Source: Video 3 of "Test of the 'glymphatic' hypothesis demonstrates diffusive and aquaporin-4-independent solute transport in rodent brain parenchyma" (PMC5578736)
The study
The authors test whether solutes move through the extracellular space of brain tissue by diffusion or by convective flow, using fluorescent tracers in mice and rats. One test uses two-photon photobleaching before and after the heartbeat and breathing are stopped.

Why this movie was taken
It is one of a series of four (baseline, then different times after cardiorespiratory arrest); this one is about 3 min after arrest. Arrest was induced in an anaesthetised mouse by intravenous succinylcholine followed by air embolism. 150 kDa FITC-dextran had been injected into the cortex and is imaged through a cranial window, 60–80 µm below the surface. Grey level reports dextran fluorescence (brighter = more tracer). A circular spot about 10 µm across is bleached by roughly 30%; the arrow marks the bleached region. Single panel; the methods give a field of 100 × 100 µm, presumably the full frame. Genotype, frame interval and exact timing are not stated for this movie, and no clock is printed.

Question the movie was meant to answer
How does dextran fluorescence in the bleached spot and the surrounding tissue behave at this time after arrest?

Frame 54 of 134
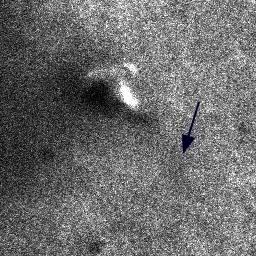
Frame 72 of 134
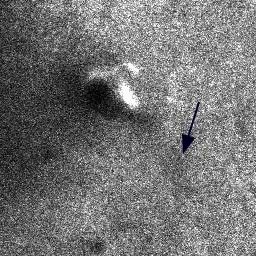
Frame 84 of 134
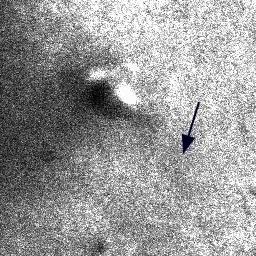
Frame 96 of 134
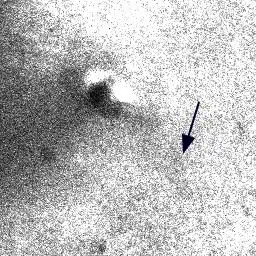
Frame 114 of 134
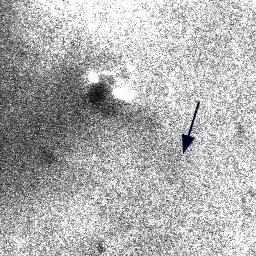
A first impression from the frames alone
Abrupt surge in dextran fluorescence reaches the two sides of the field at different times. Seen: after a slow creep, tissue fluorescence climbs steeply from about frame 75 to roughly twice its starting level near frame 99. The bright side rises first; the dim side follows one or two acquired images later and more slowly. Known: in other ischaemia work, anoxic depolarisation spreads through grey matter within minutes, swelling cells and changing light scattering. Inference: the surge could be the optical sign of that depolarisation crossing the field. Shrinking gaps alone would not brighten a blurred volume that keeps the same amount of tracer, so clearer tissue, a depth shift or inflow of tracer must contribute. The background does not mention such an event, and it begins while the bleached spot is still being followed.

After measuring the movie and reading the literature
Brightness wave sweeps dying mouse cortex
In one movie of one mouse, about three minutes after the heart stopped, dye lying between brain cells nearly doubled in brightness as a front that crossed the 0.1 mm field in about two seconds, a few millimetres per minute, which fits the depolarisation wave the authors name in the caption but did not record electrically here.

When circulation stops, cortical cells run down their ion gradients and a depolarisation wave sweeps through within minutes, swelling them. The first reader suspected that Video 3 catches this wave. The decisive tests, an electrical recording and a z-stack, do not exist for this movie, so the cause is inferred, from one event in one mouse. The authors' caption makes the same inference: 'subsequent swelling due to anoxic spreading depolarization'. They do not describe how it looks in the dextran channel in anything I read.

The brightening is real. Mean fluorescence creeps from 93 to 116 grey levels, climbs to 188, then falls to 165. Blocks gain about 1.8-fold on the bright side and 2.0-2.4-fold in much of the dim left, at constant noise per unit signal, so detector gain did not change. It occurs in 1 of 4 movies.

The abruptness is largely a timing artefact. The bend falls at image 25, where Fig. 4B implies that sampling slowed from about 0.26 to 1 s. Video 4's brightness slope jumps there per image but is constant per second, and drift in Video 3 nearly so; recovery curves and Video 2 support this clock only weakly. In real time the surge is a smooth rise over about 8 s.

The staggered arrival survives its checks. It is a gradient from top right to bottom left, with half-rise from 9.4 to 11.2 s. Within the evenly bright right half a plane gives R2 0.68 and 3.5 mm/min. Simulated simultaneous rises and all three other movies give no gradient. Against a simple wave, speed falls from 104 to 54 um/s as the level is raised, peak time shows less gradient, and the whole field is not one plane. A range of 2.5-6 mm/min is fair, within the published 1-9, and near the 4.1 mm/min optical front reported after cardiac arrest in rat cortex. Slices show a similar rise then fall in transmittance. What is left as new is the reporter and the scale.

Why the tracer brightens is open. Shrinking gaps alone should conserve tracer per imaged volume (inference). Reduced scattering is favoured, at about even odds. A shift in depth is a serious rival or contributor: texture correlation drops during the surge, for example from 0.82 to 0.56, although saturation adds to this. Expulsion of tracer from the visible perivascular space is unlikely, as the rise starts away from it. I put depolarisation as driver at 0.8 and claim nothing beyond this single field.

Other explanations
1) Tissue moving in depth onto brighter tissue: for, texture correlation falls during the surge (0.80 to 0.62 top right, 0.82 to 0.56 bottom right, 0.90 to 0.77 bottom left), the lower profile shifts 8 px (3 um) and the vessel profile changes; a tilting swell could imitate a front. Against, brightness rises everywhere, lumen included; part of the texture loss is saturation. 0.2 as main optical mechanism; not testable without z-stacks, and compatible with depolarisation as driver.
2) Detector gain: excluded by constant noise/mean ratio. Laser power would leave that ratio unchanged but should be simultaneous; the lag argues against it. About 0.01.
3) Frame-interval change: about 0.9 that it makes the bend look abrupt; cannot cause the doubling, decline or lag.
4) Lag as an artefact of saturation, dimness or amplitude: against, it persists in the evenly bright right half, with covariates, and at the 10-25% level where saturation is small; null simulations and 3 of 3 control movies show none. About 0.03.
5) Tracer expelled from perivascular or subarachnoid space: against, the rise starts at the top right, not at the bright crescent, and is too fast for 150 kDa diffusion (inference). Flow from outside the field not excluded. About 0.08.
6) Acidification of fluorescein: dims it (established), the wrong sign for the rise; might add to the later decline.
7) Emptying of an overlying vessel lifting a shadow: would fit the larger, later gain on the dim side; untested and does not explain the bright side.

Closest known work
NEAREST, PMC9259543 (opened at passages; legend read, figure not viewed): terminal spreading depolarisation after cardiac arrest in rat cortex as a travelling optical front with voltage-sensitive dye, 4.1 mm/min between two regions. Same: cardiac arrest, cortex, optical front, similar speed. Differs: voltage dye, wide field, rat. Left as new: only the reporter and scale, i.e. an inert extracellular dextran in two-photon microscopy nearly doubling as the front passes a 100 um field.
PMC5736969 (opened): anoxic depolarisation in slices, transmittance up 38.5% in L2/3, spreading at 1.7-4.0 mm/min with LFP, then falling. Same rise then fall; differs: slices, transmitted light.
PMC9259534 (opened): scattering change used to time depolarisation in rat cardiac arrest; known speeds 1.5-9.5 mm/min.
PMC6594042 (opened): two-photon endfoot swelling and arteriole constriction in spreading depression; label in astrocytes and blood.
PMC3137632 (opened): two-photon dendritic beading. PMC13406372 (opened): modelled volume shrinkage; no comparable wave in passages read.
PMC10390554 (not opened): depolarisation and perivascular flow model. Risher et al. 2009, cited by the source, not opened.

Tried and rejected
Rejected: detector gain change; sudden onset (sampling switch); lag from saturation, dimness or amplitude (covariates, shuffles, simulations, three control movies); rise centred on the perivascular crescent. 
Not decisive: recovery curves as proof of the clock; texture correlation as a depth test, since decorrelation during the surge mixes saturation, swelling and focus. 
Came out partly against a simple wave: threshold-dependent speed and weak gradient in peak time. 
Could not be run: electrical recording, z-stack, second animal.

